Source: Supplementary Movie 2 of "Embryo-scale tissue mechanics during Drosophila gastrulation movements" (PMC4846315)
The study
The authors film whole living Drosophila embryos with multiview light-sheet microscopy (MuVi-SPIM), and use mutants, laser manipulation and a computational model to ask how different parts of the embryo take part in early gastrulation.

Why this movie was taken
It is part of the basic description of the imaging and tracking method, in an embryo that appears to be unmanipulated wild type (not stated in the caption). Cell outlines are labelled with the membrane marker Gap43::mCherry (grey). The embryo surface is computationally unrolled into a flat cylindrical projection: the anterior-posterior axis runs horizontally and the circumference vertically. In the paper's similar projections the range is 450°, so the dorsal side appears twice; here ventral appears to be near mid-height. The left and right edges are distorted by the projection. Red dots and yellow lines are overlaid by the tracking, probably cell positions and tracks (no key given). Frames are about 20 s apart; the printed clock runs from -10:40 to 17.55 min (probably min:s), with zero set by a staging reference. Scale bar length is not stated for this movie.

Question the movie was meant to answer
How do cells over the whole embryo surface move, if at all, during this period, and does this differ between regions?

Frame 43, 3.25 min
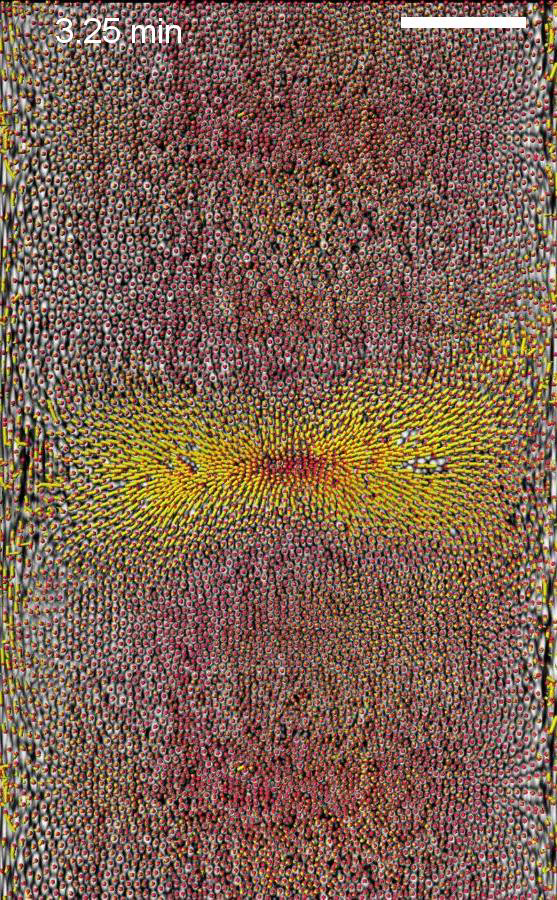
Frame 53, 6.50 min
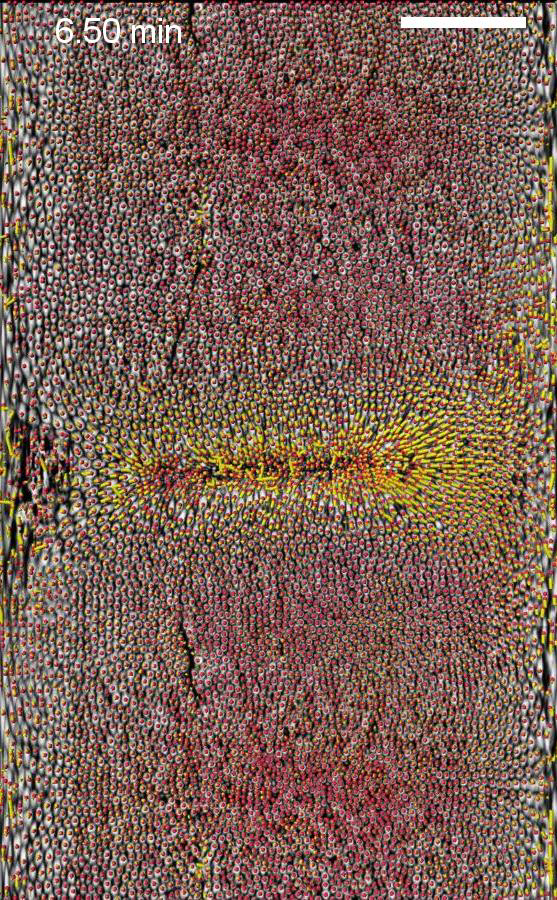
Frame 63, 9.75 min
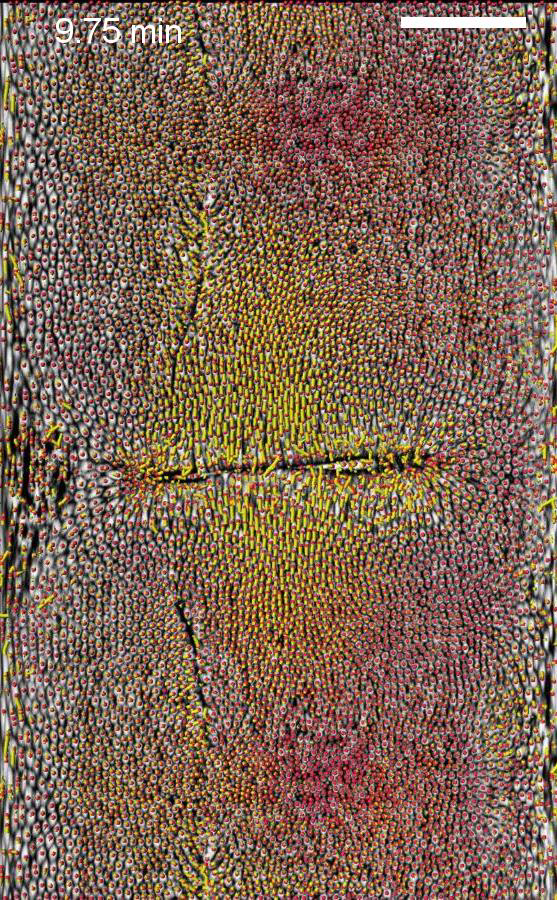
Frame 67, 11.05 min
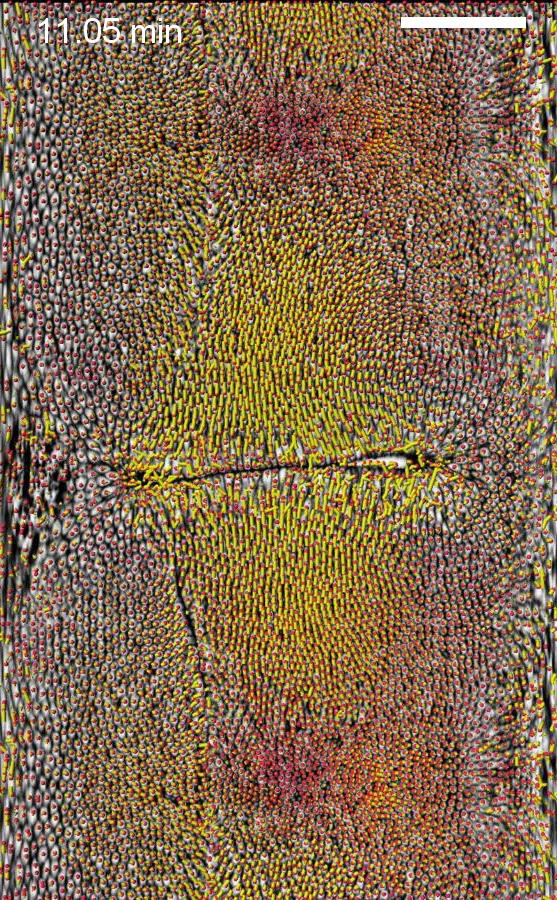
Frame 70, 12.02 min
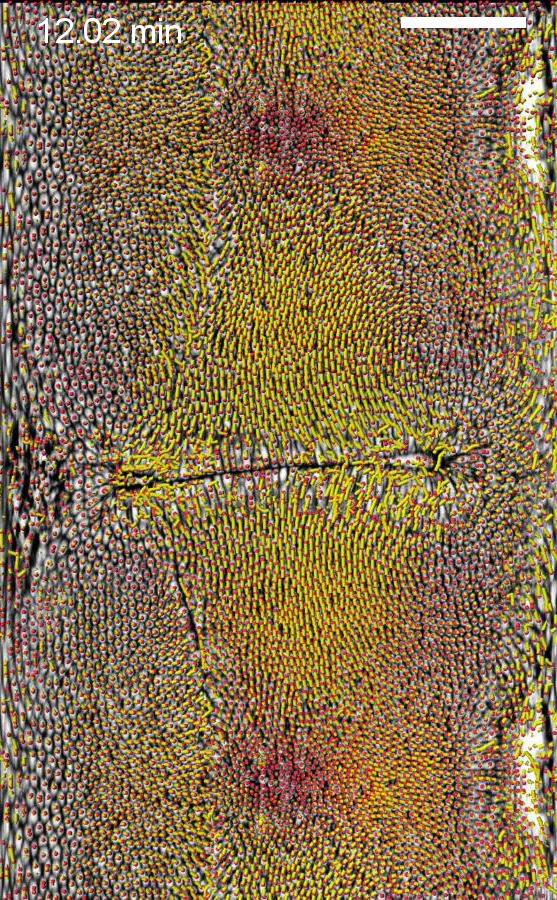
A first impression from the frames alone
A membrane-dense cluster forms at the anterior ventral tip early in mesoderm contraction and persists. Seen: elongated, strongly Gap43-labelled streaks appear near the anterior ventral pole at about 2.9 min, become a compact cluster by about 4.5 to 6.5 min, and stay to the end. They precede the cephalic slits and are separate from the midline strip. The notes do not describe them. Inference: local apical constriction or buckling of anterior endoderm or head tissue, or passive wrinkling as the mesoderm pulls cells away from the tip. Persistence after ventral inflow fades argues weakly against a purely elastic wrinkle. Projection distortion near the pole could enlarge it.

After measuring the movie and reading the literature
Patch at fly embryo's front tip comes, fades
In the one fly embryo that could be examined, a membrane-bright patch appears at the lower front tip while the contracting belly pulls the sheet backwards, and mostly fades as the sheet slides back; why it appears is not settled.

First, what is missing. Only one embryo shows this region, and no section through its tip, no myosin image of adequate detail and no mutant surface view was available. The cause is therefore untested. One test that could be run went against the simplest explanation.

The observation is real in that embryo. The tracked movie is in inverted contrast, and Supplementary Movie 1 shows the same embryo mirrored, in normal contrast and without overlay. There, a membrane-bright patch appears at the ventral side of the anterior tip near 2 min and peaks near 7 min. Two lateral windows at the same level do not change. The patch does not persist unchanged: at the last frame its area is 47, 30 or 7% of maximum depending on threshold, although in the inverted movie the decline looks smaller. The streaky look carries no information, because cells near the poles are stretched by the projection.

Its timing follows tissue movement. All 45 tracers placed behind the tip slid backwards, by a median of 24 pixels, and all returned below half of that. Patch area follows this excursion, also when rates of change are compared (r 0.82 to 0.91 within 4 frames). The tracers share one flow, so this is a single event, and correlation is not cause.

Against a purely passive pull, all 45 tracers at the posterior end moved as far towards the middle and recoiled, yet no comparable patch formed there until about frame 80. Something about the anterior end must matter: its shape, its tissue or how it is sampled.

The nearest opened paper, from work with the same kind of microscope, reports that ventral contraction draws the polar caps inward and widens the space at the poles, and models compression just beyond the mesoderm ends. An inward-drawn tip sampled on a surface smoothed over 10-20 um could look membrane-dense. This reading gets about 55%. It includes both true crumpling and oblique cutting, which cannot be separated here. Pure sampling gets about 20%. Active constriction of anterior tissue gets about 20%: the posterior result favours it, while the definite opening forms further back as the patch fades.

All six main figures were opened, and none shows this tip during the event. What is left as possibly new is the local, anterior-only, mostly reversible patch in one embryo. A mid-sagittal section from the raw data would be decisive.

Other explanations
(a) Sampling artefact with smooth normal apices, about 20%. For: pole edge, fitted smoothed surface. Against: two lateral windows at the same AP level do not change, and small dark profiles lie inside the patch in frames 52-62. Neither excludes a local ventral mis-fit.
(b) Active constriction of anterior endoderm or head cells, about 20% (raised after the posterior result). For: anterior-only, small profiles, residual brightness. Against: the definite opening at the anterior furrow end (frames 72-86) forms posterior to the patch while the patch fades. Supp. Fig. 6b marks Myo-II along the ventral furrow but is too coarse at the tip to exclude it.
(c) Debris, vitelline fluorescence, saturation or overlay, about 5%. Against: smooth growth and decay, saturation <=3.4%, present without overlay.

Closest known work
Nearest: PMC9187723 (Fierling et al. 2022), opened at passages, figures not viewed. Same: contracting ventral sheet pulls polar caps inward, perivitelline space at the poles grows in vivo, anterior pole distance measured over time, DV compression modelled beyond both mesoderm ends. Left as new: a localised membrane-bright patch at the anterior ventral tip, its near-synchronous rise and fall with tissue displacement, and its absence posteriorly, in one embryo. Unread figures there could already show it.
PMC7054018 (review, opened at passages): AP tension in mesoderm; no anterior-tip patch in those passages.
PMC12527948 and PMC12527943 (search openings only, not opened): compressive stress at the head-trunk boundary; a different place.
PMC4846315: source, opened at passages.

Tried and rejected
Streak orientation as wrinkle direction: rejected, controls equally aligned. Movie 1 as independent repeat: rejected, same embryo. Posterior sheet as matched test: equal pull, no patch, counts against a purely passive pull. Movies 6, 10, 14, 16: tip not in view. Brightness measure checked on a visible case: it detects the mid-furrow (0.002 to 0.28). Single-hump correlation was checked on rates and three thresholds. Fixed-window displacement replaced by tracers. Figs 3, 4, 6 were opened after the first draft and changed nothing.

